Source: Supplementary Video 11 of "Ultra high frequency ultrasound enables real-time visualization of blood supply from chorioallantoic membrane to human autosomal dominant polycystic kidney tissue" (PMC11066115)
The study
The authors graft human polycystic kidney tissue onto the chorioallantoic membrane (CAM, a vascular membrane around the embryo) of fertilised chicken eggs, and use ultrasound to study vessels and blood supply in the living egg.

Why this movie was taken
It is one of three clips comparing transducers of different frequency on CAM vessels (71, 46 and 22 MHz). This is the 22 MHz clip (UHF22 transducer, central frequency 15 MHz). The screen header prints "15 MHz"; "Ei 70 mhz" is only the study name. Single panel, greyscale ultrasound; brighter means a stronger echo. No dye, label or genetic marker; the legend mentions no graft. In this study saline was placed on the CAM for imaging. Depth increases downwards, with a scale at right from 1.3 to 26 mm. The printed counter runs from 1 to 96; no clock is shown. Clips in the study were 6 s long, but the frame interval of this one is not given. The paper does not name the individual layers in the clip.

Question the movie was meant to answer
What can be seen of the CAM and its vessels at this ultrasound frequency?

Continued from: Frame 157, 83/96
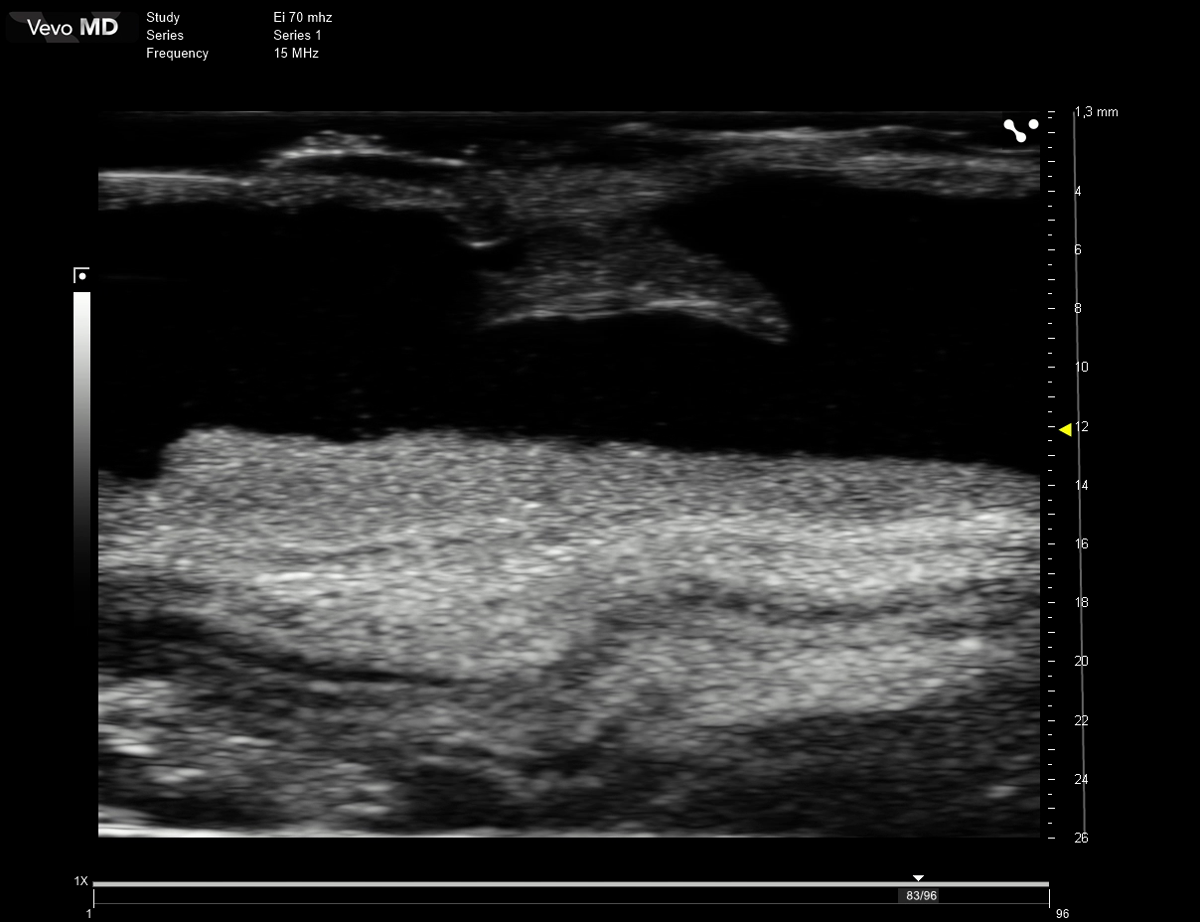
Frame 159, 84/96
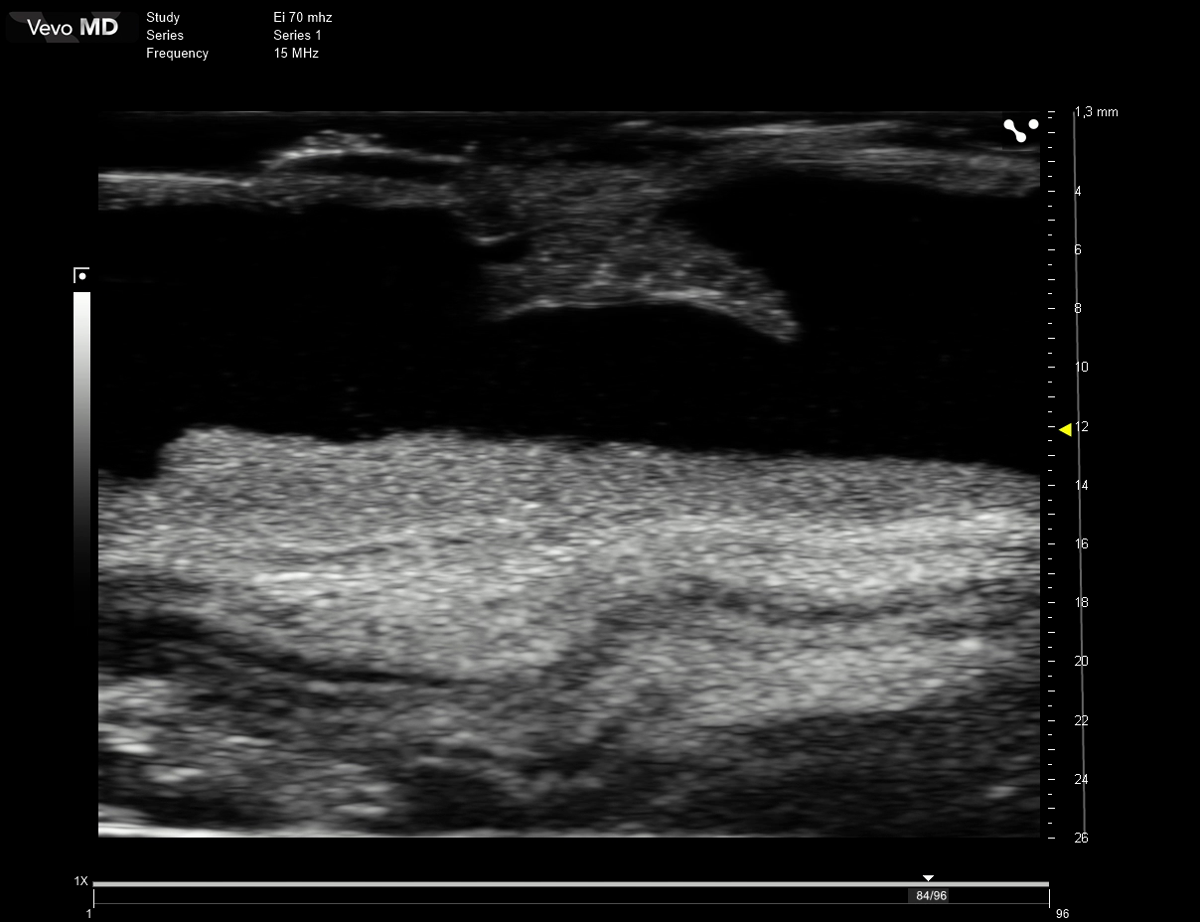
The body's second jerk continues for one more count, now pressing up and bending rather than rising as a whole. The middle of its lower margin lifts another 0.3–0.4 mm, while its tapered tip keeps almost the same depth and reaches outward by about 0.2–0.3 mm. The arch therefore steepens, as flexible tissue would do if driven from outside the section, with some rolling. Brighter specks and short streaks appear inside the body, so a new part of its interior is probably entering the section; they do not identify bone, muscle or a joint. As at counts 46–47, the fast phase outlasts a single count, which again suits an embryonic twitch, though an amnion-driven tug remains possible.

The membrane beside the contact rises by about 0.2 mm, and the hanging peak shifts slightly sideways as its rim tilts. Their movement together with the body suggests pushing, directly or through fluid, rather than a vascular pulse. A sliver of fluid still separates the peak from the body. The deep layers hold, and no blood flow is resolved.

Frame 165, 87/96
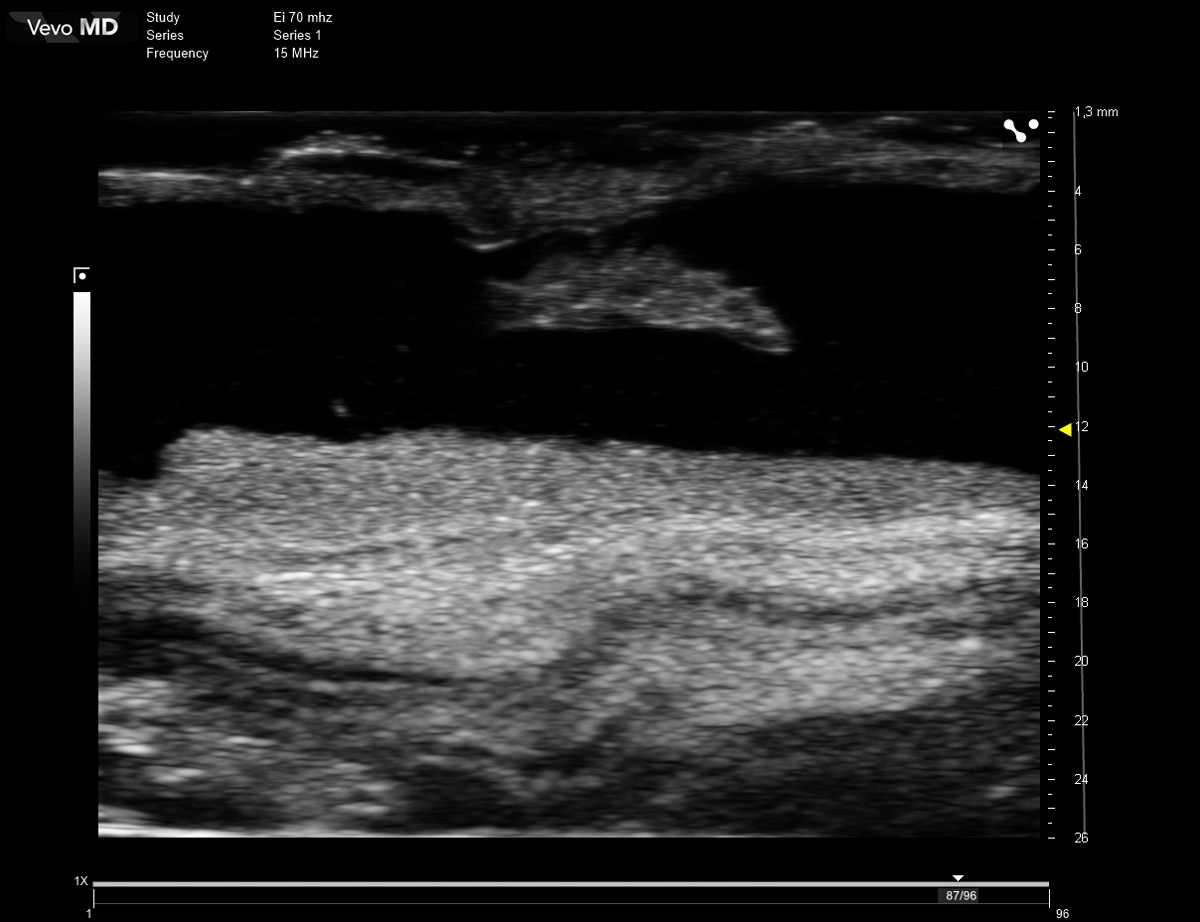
The body recoils from the membrane, and fluid reopens between them. The continuity at counts 83–84 was therefore probably contact or oblique overlap, not fusion. The middle of its lower margin drops steadily, by about 0.25–0.3 mm a count and 0.8 mm in all, while the tip sinks only about 0.4 mm, mostly late, and draws back about 0.2 mm. The arch flattens, as flexible tissue would when a bending force eases. As after the first jerks, a fast lift gives way to a slower descent spread over several counts, which suits a relaxing embryonic part, though amniotic recoil remains possible.

A dark cleft appears at counts 85–86 and widens, still crossed by faint echoes: residual overlap or a thin strand. The membrane's underside reappears as a thin line joining the hanging peak's rim, and it settles about 0.2 mm over the body, further evidence that the body had been pushing it; well beyond the tip it is still up and falls later. A bright particle enters the section just above the floor and stays almost in place, probably carried in across the plane by stirred fluid. No vessel pulse or blood flow is resolved.

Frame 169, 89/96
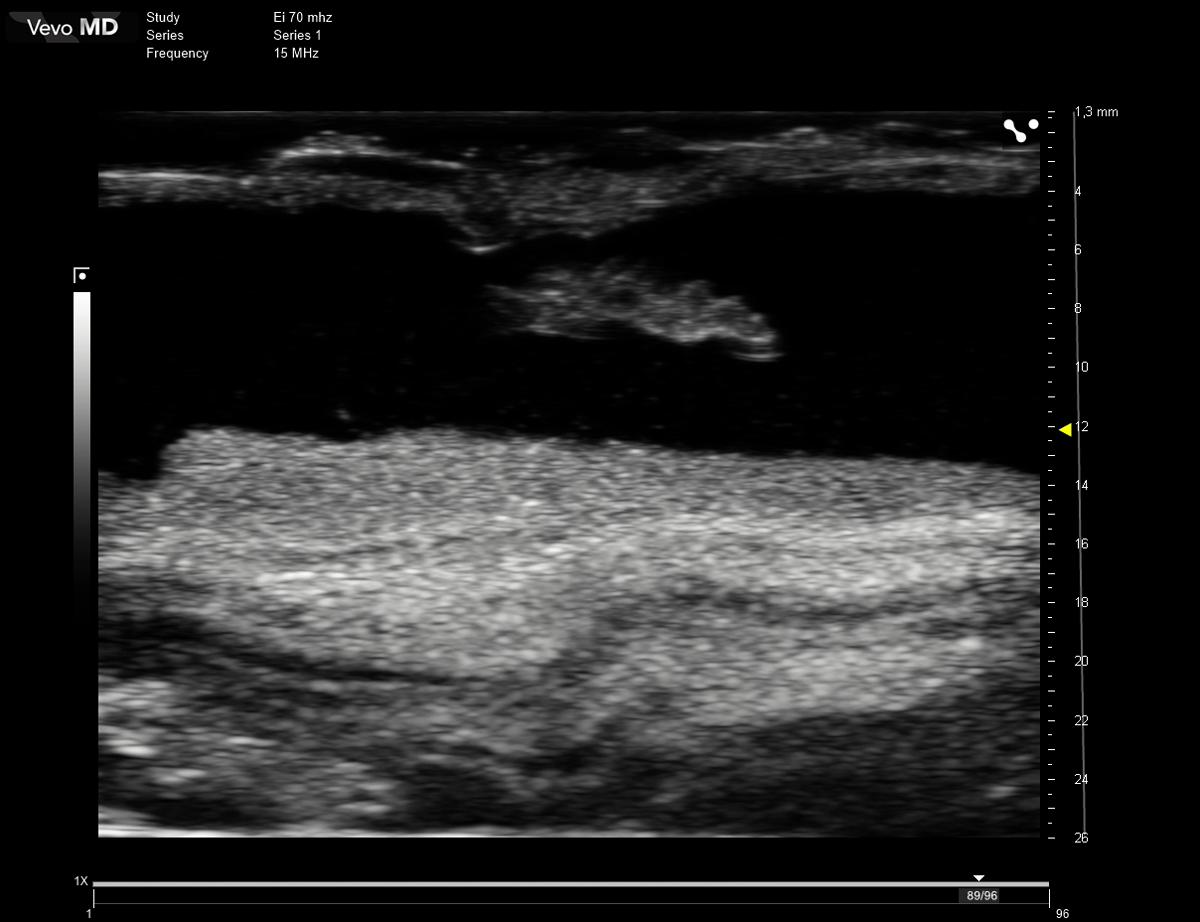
The body completes its separation from the membrane and keeps settling, more slowly, as expected of flexible tissue relaxing after a jerk. Its tip sinks only about 0.2–0.3 mm and draws back by 0.3–0.5 mm, more in the first count than the second, while its upper margin drops by 0.4 mm or more. The faint echoes that bridged the cleft disappear, leaving continuous fluid beneath the membrane. They were therefore probably overlap or brief contact, although a strand could have left the section.

The body also seems to roll. Its smooth lower margin becomes uneven and its profile thins, while an echo-poor spot about half a millimetre across grows clearer inside. This could be a small lumen, weakly reflecting tissue or chance speckle; one sighting does not make it a vessel. Muscle relaxation in an embryonic part and amniotic recoil both remain possible.

The particle above the floor sinks about 0.2 mm and fades. The membrane settles in the same counts: its hanging peak moves by only about 0.1 mm, but the stretch beyond the body's tip falls by about 0.2 mm. The push on it has largely ended near the body and is easing farther out. No vessel pulse or blood flow is resolved.

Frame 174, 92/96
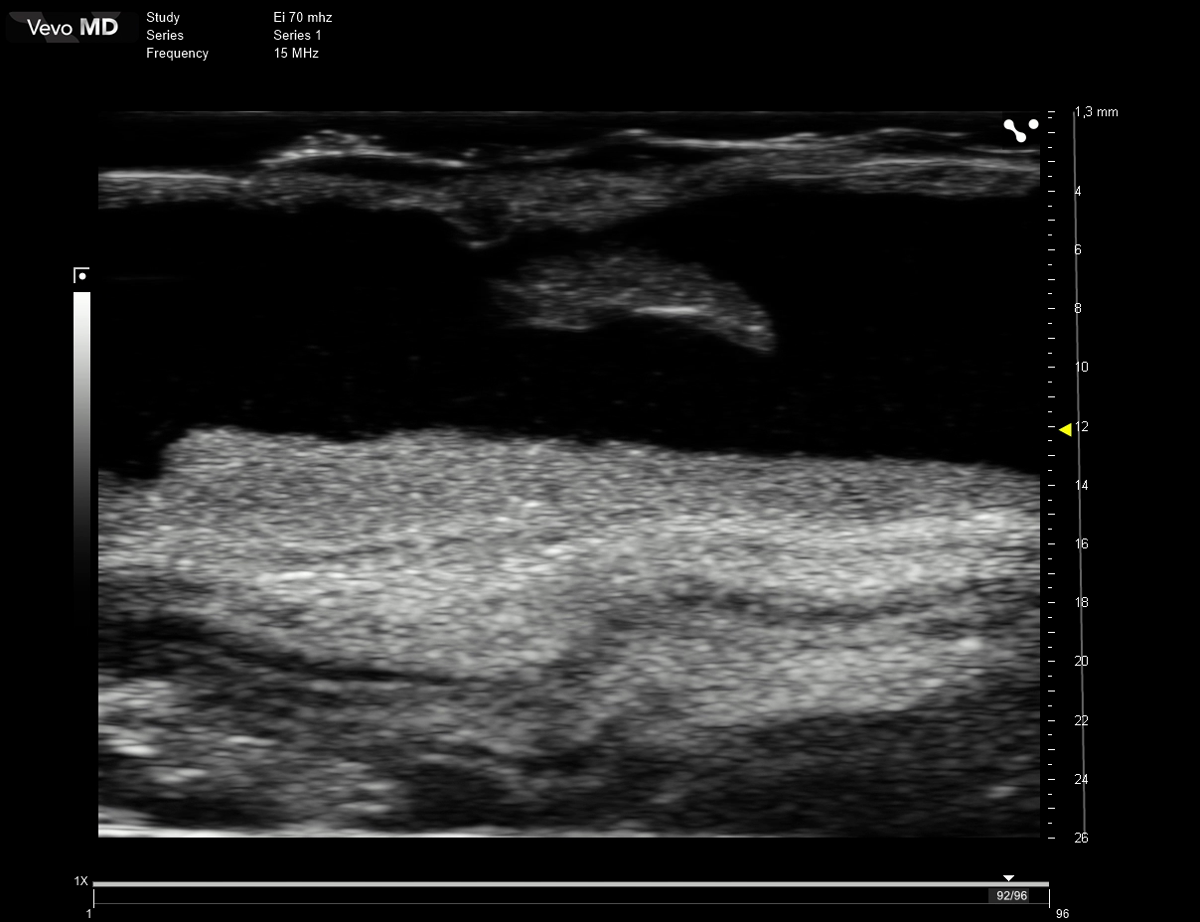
The body makes another abrupt move, probably a fresh twitch, after pausing for two counts. Its tip and outline hardly change until count 91. Within the next count the middle of its lower margin rises by roughly 0.6–0.8 mm but its tip by only 0.2–0.3 mm. The ragged, waisted profile becomes a smooth, filled arch, so the body both bends and rolls, as flexible tissue driven from outside the section would. Fast lifts have now come at counts 33, 46, 83 and 92, with slower ones near 55, 70 and 77. Their unequal size and gaps of about 6 to 15 counts suit repeated embryonic movements better than a steady heartbeat, but so short a series cannot exclude a loose rhythm. If the clip lasts 6 s, lifts come roughly 1–2.5 times a second, overlapping the 0.2–2 Hz reported for leg movements at day 9 (PMC2700958). An amnion-driven tug remains possible.

The echo-poor spot persists during the pause but vanishes with the roll, so a lumen remains unproven. The new bright streak is probably an interface facing the beam, not proof of bone.

The membrane's thin upper sheet brightens progressively from count 90, before the jerk, so the jerk did not start that change. Its hanging peak rises by only 0.1–0.2 mm as the rim dims. No vessel pulse or blood flow is resolved.

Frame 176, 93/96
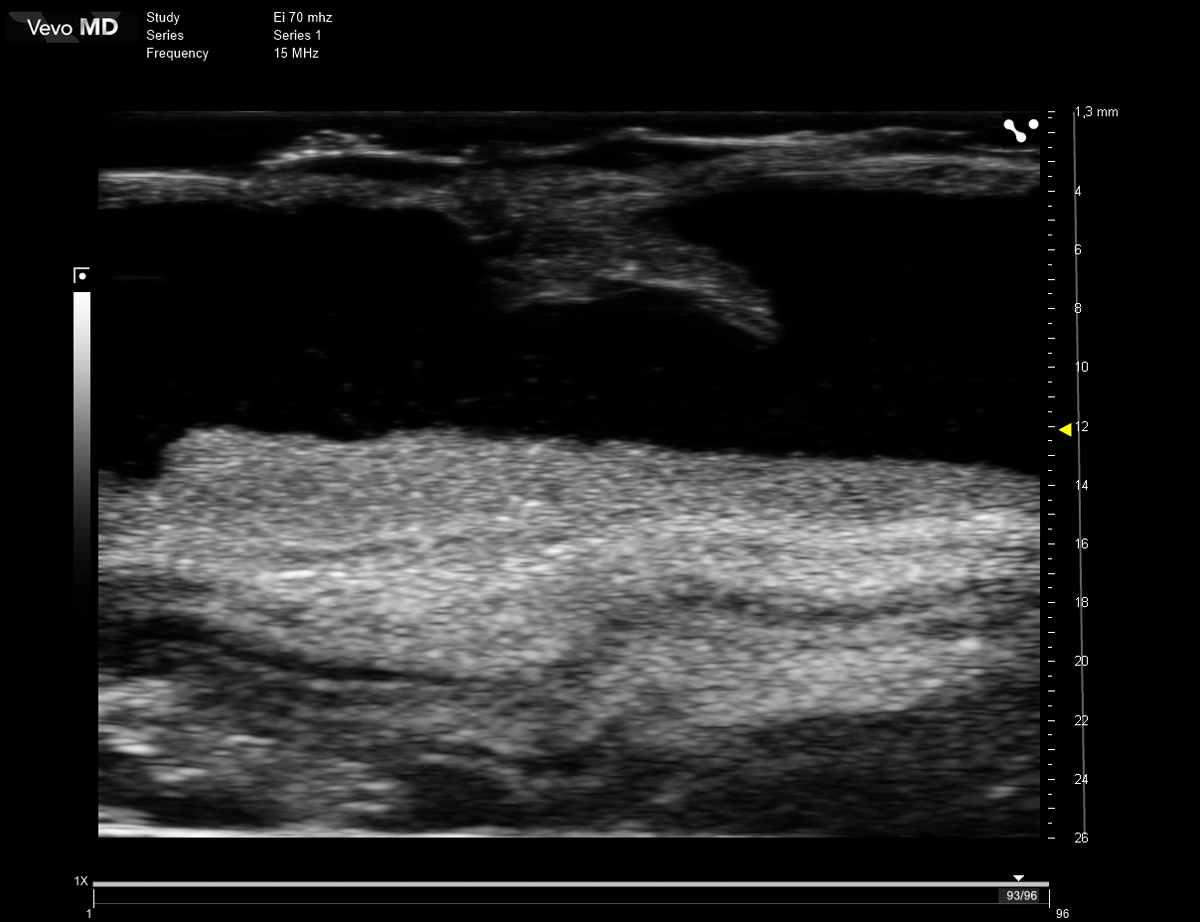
The third jerk continues, slightly faster than in its first count, and drives the body up against the membrane again. The middle of its lower margin rises about another 1 mm, but its tip only about 0.3 mm while reaching slightly outward, so the arch steepens as flexible tissue bends. If the clip lasts 6 s, that is roughly 15 mm/s, which suits a muscle twitch better than slow drift, though an amnion-driven tug remains possible.

The fluid gap closes and speckle bridges body and membrane over several millimetres, as at count 83. Because they separated visibly in between, this is probably renewed contact or oblique overlap, although a hidden attachment is not excluded. The streak along the lower margin dims and breaks up as the margin tilts, supporting an interface that had faced the beam.

The hanging peak lifts about 0.2–0.3 mm, while the upper sheet and deep layers hold, so the push is local. No vessel pulse or blood flow is resolved.

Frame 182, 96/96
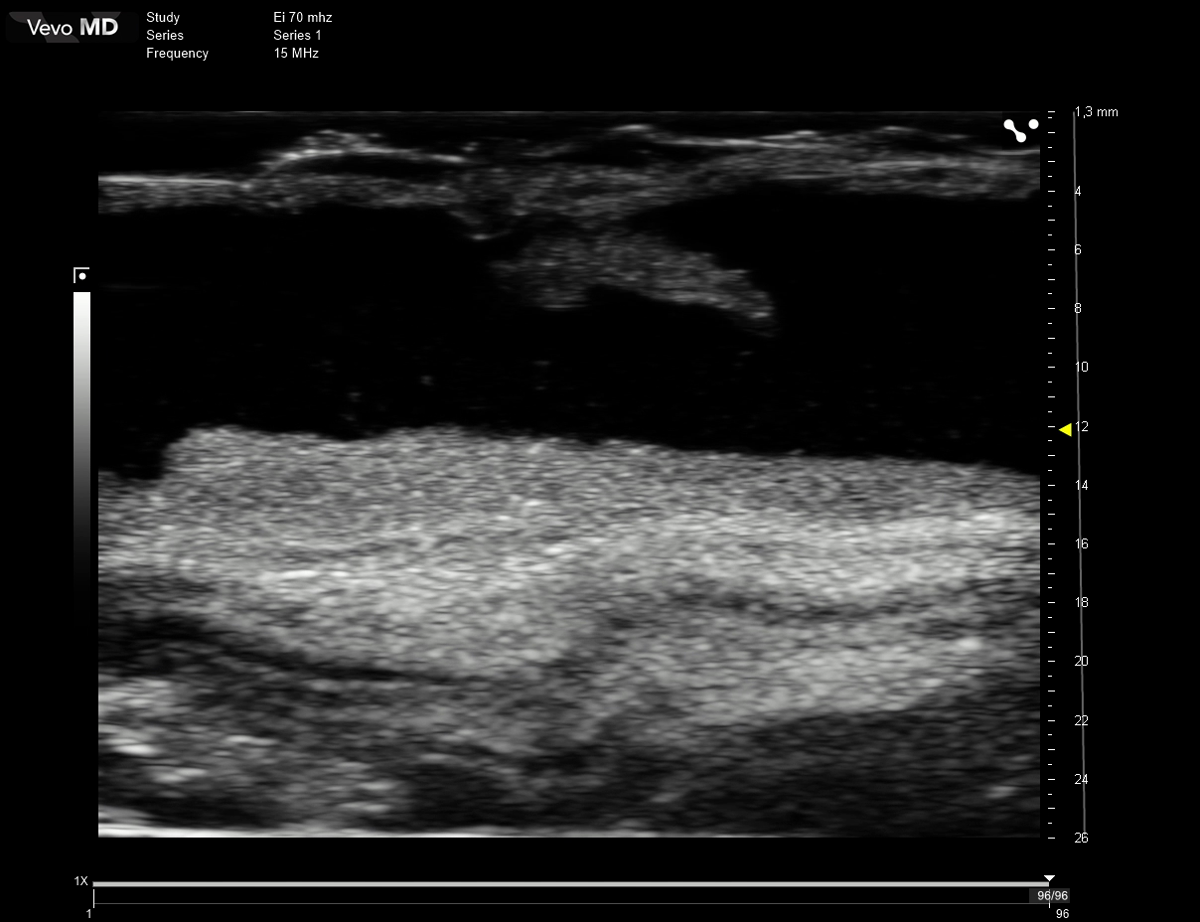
The third jerk ends and the body begins to come away from the membrane, as it did after the second. Its tip rises a last 0.2–0.3 mm by count 94, then nearly stops. The membrane's underside reappears as a line and fluid widens the cleft, so the closure was again probably contact or overlap; faint echoes still bridge it at the last count. The lower margin sinks only about 0.3 mm, mostly in that count, as its bright streak vanishes, so the body probably rolls while it relaxes. Two lift-and-release cycles suit embryonic twitches, though amniotic tugging remains possible.

Specks above the floor brighten and sink about 0.3–0.4 mm, while the hanging peak moves by only about 0.1 mm.

At 15 MHz, then, the clip shows the membrane's layers, deep fluid and a moving body. The rounded, dark-centred peak remains only a candidate vessel: capillaries, wall pulsation and blood flow are not resolved, which does not mean blood was still.

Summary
The chorioallantoic membrane (CAM) is the embryo's gas-exchange organ, in which allantoic vessels driven by the embryonic heart supply and drain a dense capillary sheet. Here it appears as a speckled band about 3–5 mm deep, over echo-poor fluid (probably allantoic, possibly amniotic) and static, particle-rich material below about 12 mm.

The main activity is in the fluid. A soft body enters the section at about count 9, jerks up about 0.5 mm at 33 and sinks by 38. It jerks upward again at 46–47, swings down until about 53, rocks, then makes smaller lifts near 55, 70 and 77. Further jerks at 83–84 and 92–93 bring it against the membrane, at least in this section. It separates by 89, and fluid is reopening again at 96. It bends and rolls through the plane as one flexible structure, most likely an embryonic part moved by twitches, though amnion contraction or a thick fold remains possible. The membrane rises by 0.1–0.5 mm with the main jerks; with most of them the rise begins over the body and reaches farther stretches one to three counts later. The deep layers stay put.

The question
The movie answers this partly. At 15 MHz the CAM is visible as a continuous, undulating band, with a thin upper sheet that could be a membrane layer or the saline surface (clearest at counts 54 and 96). Sound also reaches the fluid, the moving body and material to about 26 mm, so the surroundings are well shown.

The vessels are not clearly shown. The best candidate is the hanging peak with a dark interior about 1.5 mm wide and under 1 mm deep (54, 77), but it could be a fold, and its depth mainly follows the body's movements. Capillaries, wall pulsation and blood flow are not resolved; this does not mean blood was still. In the 71 MHz clip, by contrast, a round, probable vessel is filled with fast-changing speckle, as flowing blood would give, while the speckle inside this peak stays almost constant from count to count. The two clips show different views and frame rates, so frequency may not be the only cause.

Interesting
1. The body jerks abruptly (33, 46, 83, 92), with smaller lifts between, at unequal gaps of about 6 to 15 counts. This could be spontaneous embryonic motility, a sign of a living embryo; leg movements at 0.2–2 Hz are known at day 9 (PMC2700958). I am fairly confident of the motion, moderately confident of the source, and cannot say whether it has a rhythm. Test it with longer timed recordings and wider or 3D views to trace the attachment, then see whether neuromuscular blockade stops the jerks; amnion contraction, being smooth muscle, should persist.

2. The membrane's lift tends to spread outward from above the body (35–38, 46–51, 83–86) and settles afterwards. Embryonic movement may therefore strain the CAM, and could disturb Doppler readings or a graft. I am fairly confident of the displacement and moderately of its spread; any effect on perfusion is a guess. Test it by tracking membrane strain with simultaneous Doppler before, during and after movements.

3. Specks in the fluid move at different speeds and often do not follow the body. Embryonic movement may mix this fluid, or particles may settle in slow convection. Confidence in uneven movement is moderate, in its cause low. Test it with particle tracking in 3D during movement and blockade, and sample the fluid to identify the compartment and particles.

